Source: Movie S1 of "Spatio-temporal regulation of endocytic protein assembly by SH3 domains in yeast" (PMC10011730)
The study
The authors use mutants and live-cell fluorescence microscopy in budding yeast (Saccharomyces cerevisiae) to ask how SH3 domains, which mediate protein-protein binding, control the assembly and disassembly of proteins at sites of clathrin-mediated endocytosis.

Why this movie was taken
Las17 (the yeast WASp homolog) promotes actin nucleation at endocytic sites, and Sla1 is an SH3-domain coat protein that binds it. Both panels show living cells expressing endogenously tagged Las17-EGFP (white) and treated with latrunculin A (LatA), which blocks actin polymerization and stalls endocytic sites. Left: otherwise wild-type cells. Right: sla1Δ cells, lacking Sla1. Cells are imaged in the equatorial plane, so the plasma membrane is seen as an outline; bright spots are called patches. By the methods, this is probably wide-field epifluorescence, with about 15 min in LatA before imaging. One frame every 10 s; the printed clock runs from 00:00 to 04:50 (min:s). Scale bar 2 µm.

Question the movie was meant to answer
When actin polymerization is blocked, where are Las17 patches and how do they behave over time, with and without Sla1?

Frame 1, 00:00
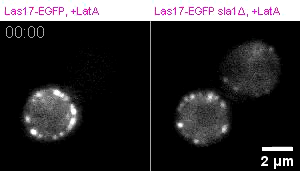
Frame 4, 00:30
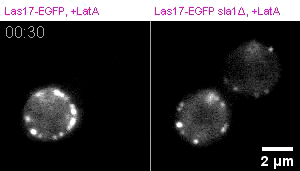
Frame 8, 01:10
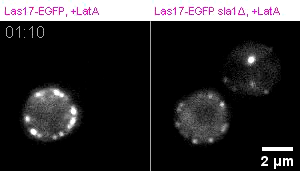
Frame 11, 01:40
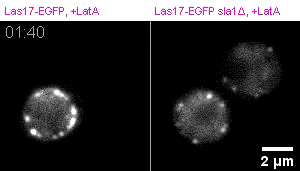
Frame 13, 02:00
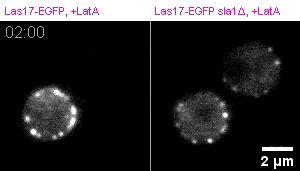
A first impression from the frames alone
A compact Las17 cluster inside the cell outshines every cortical patch in that cell. Seen: a blurred disc at 01:00 becomes a sharp, very bright spot at 01:10 and is gone at 01:20. A similar bright spot nearer the top edge appears only at 00:20. Established: Las17 is normally concentrated at plasma-membrane coats, and LatA removes actin-driven internalisation. Inference: without Sla1, Las17 may stay multimerised, perhaps with its SH3-domain partners, as a free cytoplasmic body that holds more Las17 than a membrane site does. A patch on the top or bottom membrane coming briefly into focus is the main alternative.

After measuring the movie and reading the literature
Bright Las17 spot inside a cell lacking Sla1
In one of the two filmed yeast cells that lack Sla1 and cannot build actin, the actin-starter protein Las17 twice appears for a single frame as a very bright spot inside the cell outline; the authors already marked this in their figure and report such patches in 54% of these cells.

What this movie cannot settle comes first. It is one plane, one colour, one frame per 10 s, so whether the spot is membrane-free, what it contains, and whether it moves or assembles are untested.

Las17, the yeast WASp, normally sits in patches at the plasma membrane, and in the wild-type cell with actin blocked it stays there. In one of the two cells lacking Sla1, a very bright spot appears inside the outline at 01:10. It spans many pixels and saturates the display. Its summed light is about 1.9 times that of the brightest edge patch this cell shows in 30 frames, although by peak both hit the display limit. Ten seconds earlier there is a broad disc, ten seconds later nothing. A similar spot occurs at 00:20, with fainter internal spots in both frames. The other sla1Δ cell and the wild-type cell show none with the same detector. Edge patches in those cells nearly match its brightness, so the claim holds only within its own cell.

Is it truly inside? Its depth is 0.64 to 1.22 µm depending on where the outline is drawn. Evidence on focus is mixed. In that frame two of four lasting edge patches are at or near their dimmest and the outline is slightly small, but the other two are bright and their average is normal. Even if the smaller outline were all focus shift, it would be about half a micrometre, and the membrane over the spot is roughly 1.4-1.5 µm away (inference from a round cell). A surface patch is unlikely, not excluded. Blurring the spot to imitate the earlier disc was inconclusive.

The paper reports it. Figure 2A shows these same cells, with a green arrowhead at this spot marking a cytoplasmic patch. Figure 2B and the text count such patches in 1% of 148 wild-type, 54% of 367 sla1Δ and 5% of 160 sla1Δ bzz1Δ cells, and state the same ambiguity between movement and turnover. The review exchange asks how they know the patches are cytoplasmic and leaves their dynamics open. Figures 1, 5 and 6 do not show it, and no other movie has this condition.

What the body is remains inference. The text describes cytoplasmic patches for Las17, Vrp1 and Myo5 but not Pan1, which leans towards an actin-nucleating assembly rather than a full coat. Sun and colleagues had already linked cytoplasmic WASP-myosin puncta to multivalent SH3-proline-motif binding when linker motifs of Sla1 and Pan1 were lost. What is left as new is one clipped brightness ratio in one cell.

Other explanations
1. A top or bottom membrane patch coming into focus: about 15%. For: dimmed edge patches and smaller outline in frame 8, no z-stack. Against: the geometry above, two bright edge patches in the same frame, genotype-dependent counts.

2. Las17 on an internalised vesicle or endosome: about 20% (inside the 80%). For: no membrane or endosome marker. Against: LatA blocks actin-driven uptake (established); Pan1 formed only persistent membrane patches.

3. Movement through focus versus assembly and disassembly: unresolved. The best blur of frame 8 onto frame 7 needs scale 0.52 and leaves 42% of variance; null apertures vary by about ±5,000. The authors leave it open too.

4. Noise, splice or display artefact: <3%. Multi-pixel, recurs, in the authors' own projection. Display clipping is real.

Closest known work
Nearest: PMC10011730 (source, opened): same object, same cell, with population counts. Left over: only the within-cell brightness ratio (about 1.9, one spot, clipped).

PMC5559269 (Sun et al., eLife 2017; passages opened): in sla1 W41A W108A pan1ΔPRD cells Las17 leaves cortical sites, and WASP-Myosin proteins sit at tips of actin comet tails in the cytoplasm; the authors speculate that multivalent SH3-PRM interactions trigger the puncta. Same: cytoplasmic Las17-module puncta when linkers fail, and the multimer idea. Different: here sla1Δ alone, with actin polymerisation blocked. It cites Sun 2015 (Pan1-End3 depletion; not opened).

PMC12081870 (tandem Sla1 SH3 binding to Las17): abstract opening only, not opened.

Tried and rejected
Per-frame masks were unstable; a fixed mask was used and its depth shown to be threshold dependent.
Blur test frame 8 to frame 7: inconclusive.
Whole-cell flux equal in frames 7 and 8 (81k), too noisy to decide.
Focus check: mixed for the upper cell. For the lower cell the radius fit (about 1.2 µm, too small) and two of four assumed sites (near-zero signal) were wrong, so it gives no independent focus control.

